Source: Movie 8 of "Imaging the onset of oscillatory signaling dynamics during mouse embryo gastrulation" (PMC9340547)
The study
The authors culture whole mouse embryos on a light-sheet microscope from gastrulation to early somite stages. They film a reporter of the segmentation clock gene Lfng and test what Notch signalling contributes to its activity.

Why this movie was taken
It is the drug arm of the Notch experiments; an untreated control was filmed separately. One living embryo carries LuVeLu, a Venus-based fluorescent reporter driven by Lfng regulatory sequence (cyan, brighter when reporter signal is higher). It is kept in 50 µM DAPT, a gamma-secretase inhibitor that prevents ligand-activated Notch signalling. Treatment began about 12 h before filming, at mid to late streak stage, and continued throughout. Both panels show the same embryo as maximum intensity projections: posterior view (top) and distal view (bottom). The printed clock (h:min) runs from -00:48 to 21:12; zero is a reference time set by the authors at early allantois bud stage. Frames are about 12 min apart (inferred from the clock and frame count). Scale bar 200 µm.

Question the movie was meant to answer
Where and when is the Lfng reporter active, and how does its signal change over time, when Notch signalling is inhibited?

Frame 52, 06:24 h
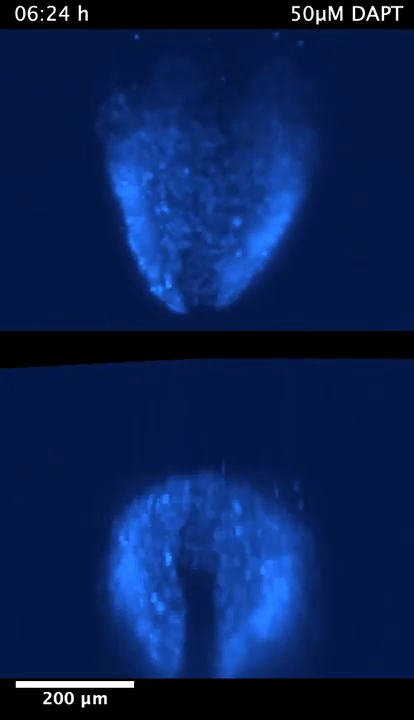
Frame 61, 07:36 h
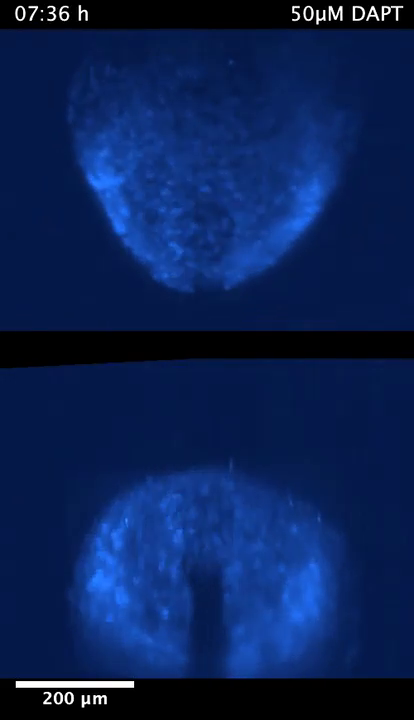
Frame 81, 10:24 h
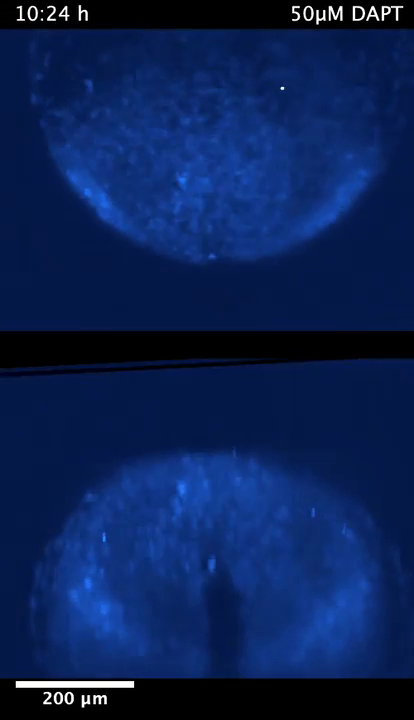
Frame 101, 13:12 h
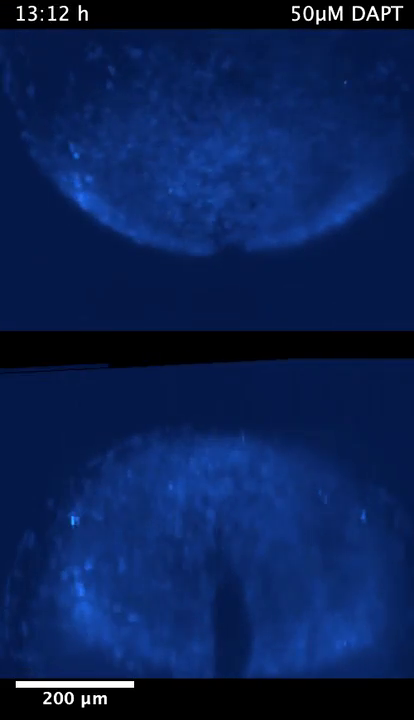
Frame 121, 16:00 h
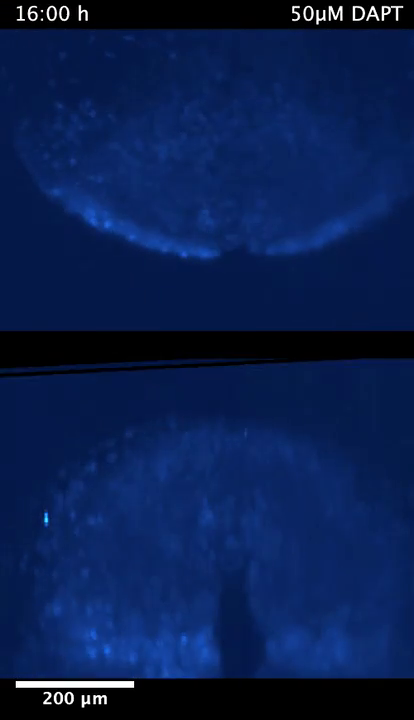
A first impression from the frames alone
One anterior Lfng domain lasts about 15 h without visible replacement by successive stripes. Seen: the band on each flank at 06:24 can be followed as a continuous labelled domain that curves anteriorly, reaches the midline channel by 16:00 and becomes a compact block by 18:48-21:12. During the same time the streak completes several cycles, yet no wave is seen crossing the darker paraxial tissue into the band. Established: in segmenting mesoderm each cycle normally delivers a new anterior stripe. Inference: the anterior domain may be governed by a maturation state rather than by arriving waves, or the first segment boundaries may be delayed or missing under DAPT, so the stripe is held. The embryo may also simply be too young for most of the movie.

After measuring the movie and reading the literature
Anterior clock-reporter front persists; waves approach it
In one mouse embryo given a Notch-blocking drug, a reporter-bright zone at the front of the unsegmented mesoderm lasts to the end of filming while clock waves travel up to its edge; untreated embryos also keep such a front, and whether the drug stops stripes from splitting off is suggested but not proven.

The front of the unsegmented mesoderm is where clock waves slow, stop and leave segments behind. The first reader saw one bright domain there in a DAPT-treated embryo, lasting about 15 h, with no waves entering and no succession of stripes.

The continuity is real in the one drug movie, on both sides. Without repeated frames, the domain is an unbroken ridge that slides anteriorly and ends as one band 56-80 um wide.

That no wave crosses is not right. Three of three posterior pulses reach 70 degrees on both flanks, up to 0.6 h later, and a tilted front reaches the band near 15 h. Only one of the three is matched by a peak in both bands. At the band, correlation with the posterior is not significant, and the untreated embryo fails the same test. So waves reach the approach to the band; entry is less certain.

Persistence is not special to the drug: three of three untreated movies hold a bright anterior front. This largely meets the reader's own refutation condition.

Whether stripes fail to split off is not settled. My first working detector found none in 16 DAPT profiles, but also none in 16 profiles of the like-mounted control, where stripes are visible by eye, against 11 of 16 in the distally mounted Movie 11. A second detector, made after that failure, gave 6 of 75 strips in DAPT, 24 of 80 in late Movie 7 and 72 of 80 in Movie 11; younger or probably younger untreated embryos gave 2 of 40 and 5 of 50. This fits missing stripes, but equally a slower embryo. Drug and control runs also differed in mineral oil, and imaging alters the axis. No boundary marker was filmed.

The left domain brightens from 107 to 166 units while tissue behind dims; the right only holds steady. Upkeep of the front without Notch cleavage is possible, as is tissue compaction or viewing angle.

The paper reports the waves under DAPT and says signal "dropped to background levels"; its text and kymographs do not point out the lasting paired front. Earlier work found 0-2 somites and loss of Lfng mRNA under such drugs, and cites a faint single rostral Lfng stripe in a few RBPJ mutants. What is left as new is one live record from gastrulation. Deciding the cause needs more DAPT embryos with a nuclear marker, vehicle controls mounted distally, and Mesp2 and Uncx4.1 staining.

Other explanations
1. Front held by a maturation state rather than by waves: about 15%. For: band-to-rear contrast rises from 1.4 to about 4 left and 1.6 to 2.5-3.2 right; left band brightens; a stable cranial Lfng stripe with its own enhancer block is known. Against: brightening is on 1 of 2 sides, rear dimming alone raises contrast, tissue compaction or turning could brighten a projection, and waves reach 70 degrees.
2. Embryo too young or slowed, by drug or light: about 10%. For: Movie 5 has one band to its end and 5 of 50 strips positive, like DAPT at 6 of 75; Movie 7 at 12-15 h has 2 of 40. Against: Movie 7 at 16-19.4 h on the same pulse-aligned clock shows stripes by eye and 24 of 80. Staging is by pulse only.
3. Stripes present but unresolved: about 5% as the sole cause of the single band, but a serious limit on the stripe claim, because posterior mounting hid visible stripes from the first detector in Movie 7.
4. Bleaching, display scaling or repeated frames creating the band: rejected; fading may add to overall dimming.
Partial loss of drug effect over about 33 h cannot be tested.

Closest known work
Nearest: PMC9340547 (source, opened). Same embryo, waves under DAPT reported; the lasting anterior front is not described.
PMC2739441 (Ferjentsik 2009, opened): DAPT or LY411575 in E8.0-8.5 embryos gives 0-2 somites (n = 65) and no Lfng mRNA; cites Barrantes and colleagues for a single faint rostral Lfng stripe in a few cases among RBPJ-null embryos. Same: faint anterior stripe with Notch impaired. Different: fixed, later stage, mRNA. It also reports complete loss of Lfng, which goes against a sustained front. The Barrantes paper was not found and not read.
PMC2776510 (opened passages): cranial Lfng stripe driven by block B; also says the first 7-9 somites form in Notch1/Notch2 and RBPJ mutants, against assuming early segmentation must fail.
Left as new: a live record, in one embryo, of the front lasting to 21 h from gastrulation.

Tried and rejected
Stripe detector with rotation: failed injection. Sheared-profile detector: passed injection in DAPT but found 0 of 16 in the like-mounted control with visible stripes, so its DAPT zero is not taken as proof. Gradient-based detector: separates Movie 7 late (24 of 80) from DAPT (6 of 75), but was designed after that failure. Early Movie 11 count noisy. Band-to-posterior correlation: not significant in DAPT or control. Persistence as a drug effect: rejected, 3 of 3 untreated movies hold a front.

